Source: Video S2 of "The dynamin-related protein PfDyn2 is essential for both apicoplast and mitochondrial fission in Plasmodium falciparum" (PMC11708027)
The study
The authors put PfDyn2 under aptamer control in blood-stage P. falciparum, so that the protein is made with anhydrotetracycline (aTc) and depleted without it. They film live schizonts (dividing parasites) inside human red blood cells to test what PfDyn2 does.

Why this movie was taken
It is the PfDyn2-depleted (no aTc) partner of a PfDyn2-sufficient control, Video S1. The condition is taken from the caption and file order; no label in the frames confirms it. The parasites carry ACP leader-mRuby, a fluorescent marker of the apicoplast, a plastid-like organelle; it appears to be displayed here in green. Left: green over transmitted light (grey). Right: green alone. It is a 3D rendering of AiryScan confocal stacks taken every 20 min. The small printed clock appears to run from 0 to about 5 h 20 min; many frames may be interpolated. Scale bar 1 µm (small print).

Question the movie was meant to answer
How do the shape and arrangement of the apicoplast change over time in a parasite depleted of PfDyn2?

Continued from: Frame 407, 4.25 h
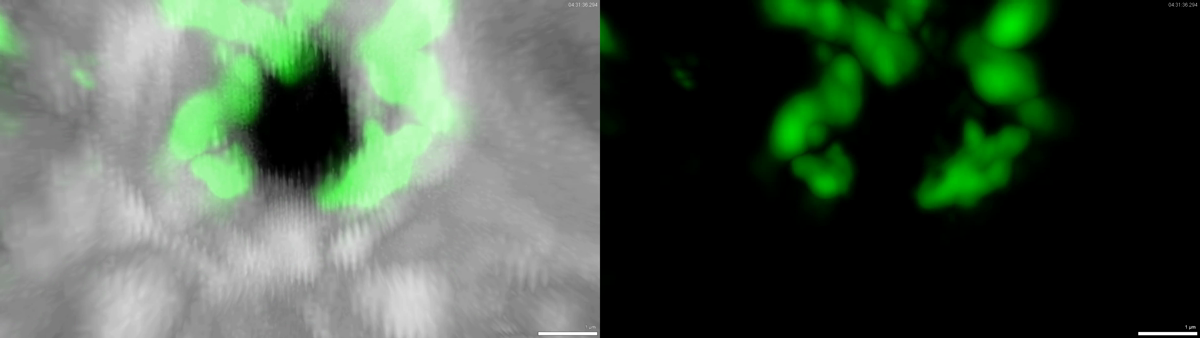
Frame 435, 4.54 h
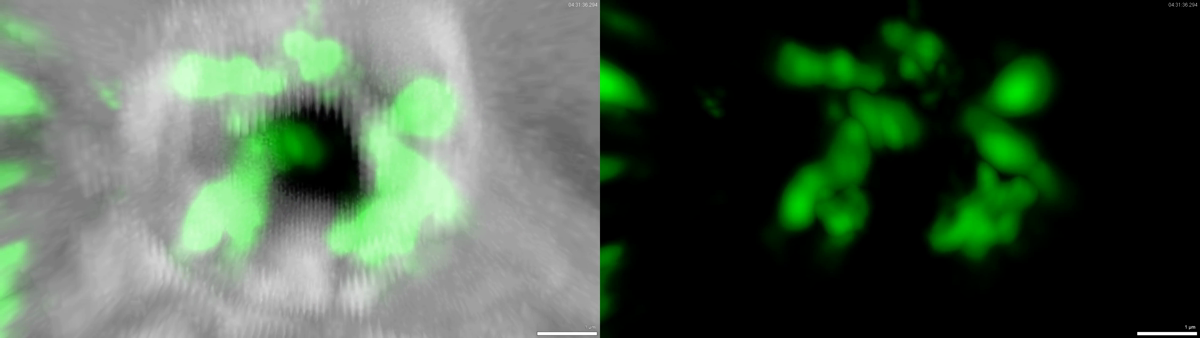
The apicoplast has not visibly changed: the clock still reads about 4 h 32 min, and only the viewpoint tilts. The tilt does help show which lobes belong together.

A two-part lobe that seemed to sit on the rim now slides across the hemozoin, so it lies at another depth and the "broken ring" I described was partly projection. Its inner end still meets the chain of lobes on that flank, with no lasting gap, so these probably form one multi-lobed piece. On the opposite flank, a dark seam separates a smooth, ovoid lobe from its neighbour from several angles, making it the best candidate here for a separate piece. The seam between that neighbour and the multi-fingered cluster opens and narrows with the tilt, leaving their link unresolved.

A beaded bar and a knot of small lobes are now fully in view, each still clumped. Mixed single and multi-lobed pieces would suit incomplete fission without PfDyn2, or division still in progress.

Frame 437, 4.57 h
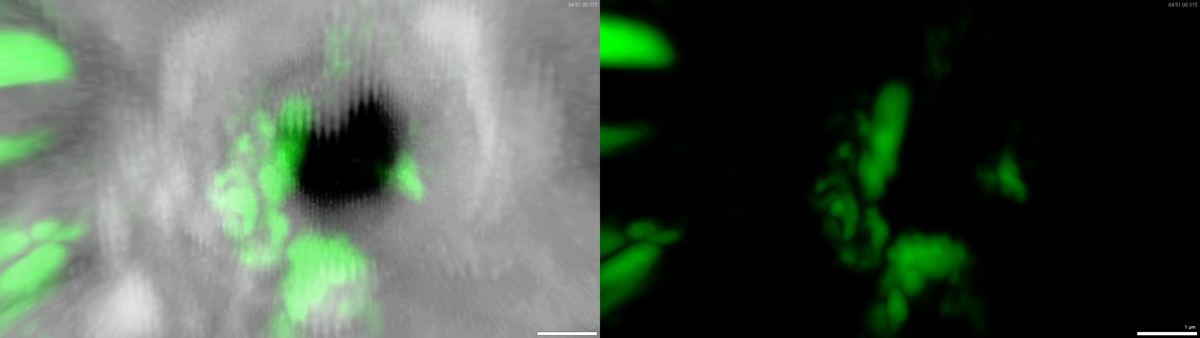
The apicoplast has lost its ring-like layout in one imaging step (clock about 4 h 51 min), and its visible mRuby-filled area falls from about 8 to 3.5 µm². The neighbour's apicoplast stays bright, which argues against general bleaching. The parasite turning or shifting is a likely cause, since visible signal has swung this widely before and the hemozoin has changed outline. But the hemozoin remains as large and dark as before, so the parasite has not simply left the imaged volume as it seemed to at 4 h 12 min, and loss of lumen contents or weak imaging of part of the organelle also remains possible.

The remaining pieces differ in form. A long rod with a knobbly lower end lies along the hemozoin, a multi-lobed clump sits apart beneath it, and a small wedge appears isolated on the opposite flank. The clump still looks joined internally, as unfinished fission without PfDyn2 would predict, but the ovoid lobe I favoured as a separate piece cannot be followed. Dim, curled threads beside the rod could be thin tubules, yet AiryScan processing of weak, out-of-focus signal can create such texture, so I relied too readily on similar threads earlier.

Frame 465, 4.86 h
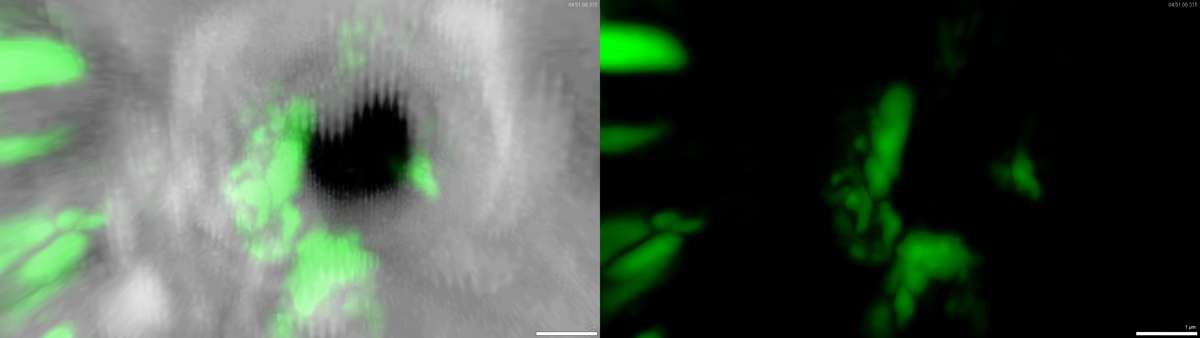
The apicoplast has not visibly changed: the clock appears to hold at about 4 h 51 min while the viewpoint rocks, so these are the same pieces seen from slightly different angles. The neighbour's lobes only slide further into view, which is not growth.

The rocking does test some of the gaps. The wedge stays isolated across the hemozoin at every angle, with no visible tubule to the rod, making it a reasonable candidate for a separate piece, though a dim or deeper link could remain. The clump's upper lobes stay merged, while a small oval lobe beneath them is set off by a thin dark seam that could be a neck or a cut. Several lobes thus probably still share a lumen, as expected if PfDyn2 is needed to finish fission, but unfinished normal division would look the same.

The curled threads keep their place beside the rod, but a processing artefact fixed in this volume would too, so their identity stays open.

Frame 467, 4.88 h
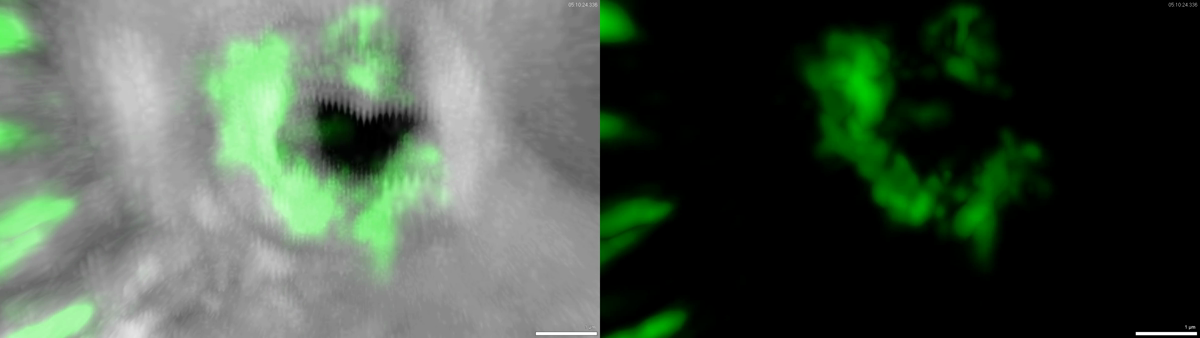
The apicoplast again appears as a large, clumped structure around the hemozoin after one imaging step (clock about 5 h 10 min). A thick, lumpy band runs along one flank and curves beneath the pigment, where the rod and clump had looked apart, and a forked piece lies on the opposite flank. Far more mRuby-filled lumen is visible than 20 min ago, so the earlier drop was probably parasite movement or depth, not loss of contents.

The band shows no clear gap along its length, as expected if branches stay joined without PfDyn2 more than 5 h into filming. Its soft, blurred outline could equally merge closely packed, separate pieces. Small beads lie between the band and the forked piece, perhaps a stretched link or fragments. The cluster beyond the hemozoin looks apart.

The wedge I favoured as a separate piece may have been the visible part of this forked branch. The curled threads are no longer distinct, which weakens their reading as stable tubules.

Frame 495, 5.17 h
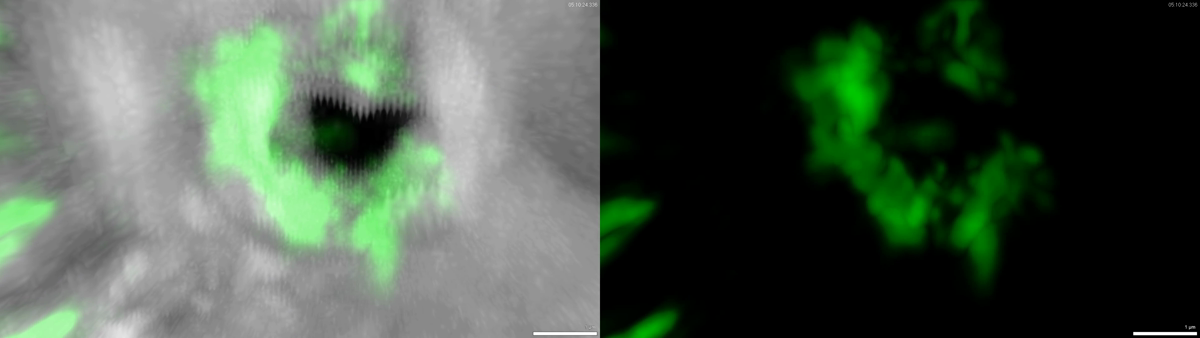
The apicoplast has not visibly changed: the clock still reads about 5 h 10 min and only the viewpoint turns slightly. The neighbour's lobes slide out of view with the turn, so their loss is not biological.

The thick band beside the hemozoin stays unbroken at each angle, although its mottled texture and a narrower middle could hide necks or tightly packed pieces. The gap between the band and the forked piece also persists, with small beads still in it, so any remaining link there must be thin or dim. The cluster beyond the hemozoin remains apart. A faint patch over the pigment shifts little, and may be a lobe at another depth or blurred signal.

More than 5 h into filming, the organelle therefore still looks like a few large, multi-lobed pieces rather than one small apicoplast per daughter, with about two thirds of its visible area in the largest. In the PfDyn2-sufficient partner, Video S1, filmed on the same clock, the apicoplast stood as many separate rods around the hemozoin by 4 h 51 min, and the pieces had scattered by 5 h 10 min, probably as merozoites were released. The contrast favours a need for PfDyn2 in final fission, but with one schizont per condition a later starting stage or faster pace in the control remains possible.

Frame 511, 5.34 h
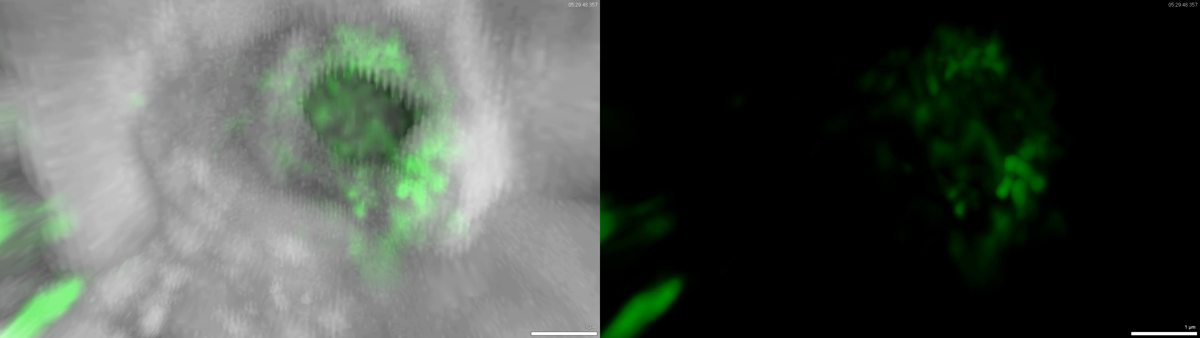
The apicoplast's thick band has given way to dim, scattered specks around and over the hemozoin in one imaging step (clock about 5 h 29 min), after which nothing visibly changes. Fission could scatter the pieces, but it would not by itself remove so much mRuby-filled lumen. Parasite movement in depth is the likeliest cause: the hemozoin and cell outline also changed, and visible signal has fallen and recovered before. One neighbouring lobe stays bright, arguing against general bleaching, but leakage of lumen contents from a dying parasite remains possible, with no later time point to test it.

The brightest remaining piece, where the forked branch lay, is a knot of small lobes that mostly touch, with a few beads set apart beside it. It could be a branched piece still sharing a lumen, or packed separate plastids. My reliance on the unbroken band as a sign of joined branches now looks too firm, since blur could have merged smaller pieces. The movie thus ends without clear division into one apicoplast per daughter, which is compatible with a need for PfDyn2 in fission.

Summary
The apicoplast is a plastid that the parasite cannot make anew, so each merozoite must inherit one. Known work shows that it forms a branched crown touching every centriolar plaque in early segmentation, then divides in sequential cuts (PMC10727503). ACP leader-mRuby fills its lumen. At 0 h (printed clock) this schizont, reportedly PfDyn2-depleted, held one apparently continuous, arched tubule with short side branches beside the hemozoin. Over the next 1 h 17 min the tubule thinned, widened again and beaded without clear cutting. By 1 h 37 min its branches formed a crown-like rosette around the hemozoin, and from about 2 h 16 min to 3 h 33 min they were mostly slim, outward fingers converging on shared bases. Gaps opened between branch groups from 2 h 35 min, but most groups kept several joined branches. At 4 h 32 min and 5 h 10 min the visible organelle was thick, clumped lobes, possibly blurred. By 5 h 29 min it was mostly dim specks and one small-lobed knot. No merozoite release was seen.

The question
The apicoplast changes from an arched tubule (0 h) to a branched rosette (1 h 37 min), then a starburst with shared bases (2 h 35 min to 3 h 33 min), then chains and clusters of lobes around the hemozoin (4 h 32 min). Branching and outward arrangement therefore proceed, while clear division into single plastids is not seen. In projection, one piece holds nearly all the signal to 2 h 16 min, and the largest piece still holds about two thirds at 3 h 33 min and 5 h 10 min.

The PfDyn2-sufficient schizont of Video S1, on the same clock, is in at least four multi-branched pieces by 1 h 37 min and more than fifteen, mostly single rods, by 4 h 51 min; its pieces scatter, probably at release, by 5 h 10 min. This supports a need for PfDyn2 in fission. It is one parasite per condition, and the control may have started at a later stage. Some groups here may have separated, so fission may not be wholly absent. After 3 h 53 min, changes of view and depth prevent tracing, and the 5 h 29 min frame cannot show the final state.

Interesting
First, the tubule narrowed reversibly between 0 and 39 min, its crest going from about 0.4 to 0.25 µm and back, and then beaded. Membrane tension or residual or other constriction machinery could shape necks without completing a cut. I am moderately confident of the reversal, but not of its cause. Faster imaging, with photobleaching of one lobe to test lumen exchange, in both aTc conditions would help.

Second, the branches spread around the hemozoin while their inner ends stayed joined. Branch positioning may be separable from fission and need little PfDyn2; the crown also forms normally without PfAnchor, a PfDyn2-binding fission factor, and the undivided organelle later collapses (PMC12083691). The clumped lobes from 4 h 32 min could be such a collapse. I am fairly confident of the layout, but not of any link to daughters. Centriolar plaque, nuclear and inner membrane complex markers would show whether each finger meets one daughter.

Third, about four fifths of the visible lumen area was lost at 5 h 29 min while a neighbour's signal held. The hemozoin paled at the same step, as it did when signal fell at 4 h 12 min, so a shift in depth is likeliest, but leakage or parasite death is possible; the drop at 4 h 51 min, with the hemozoin still dark, is less easily explained. Whole-volume intensity, an apicoplast membrane marker, a viability dye and longer filming would distinguish these.

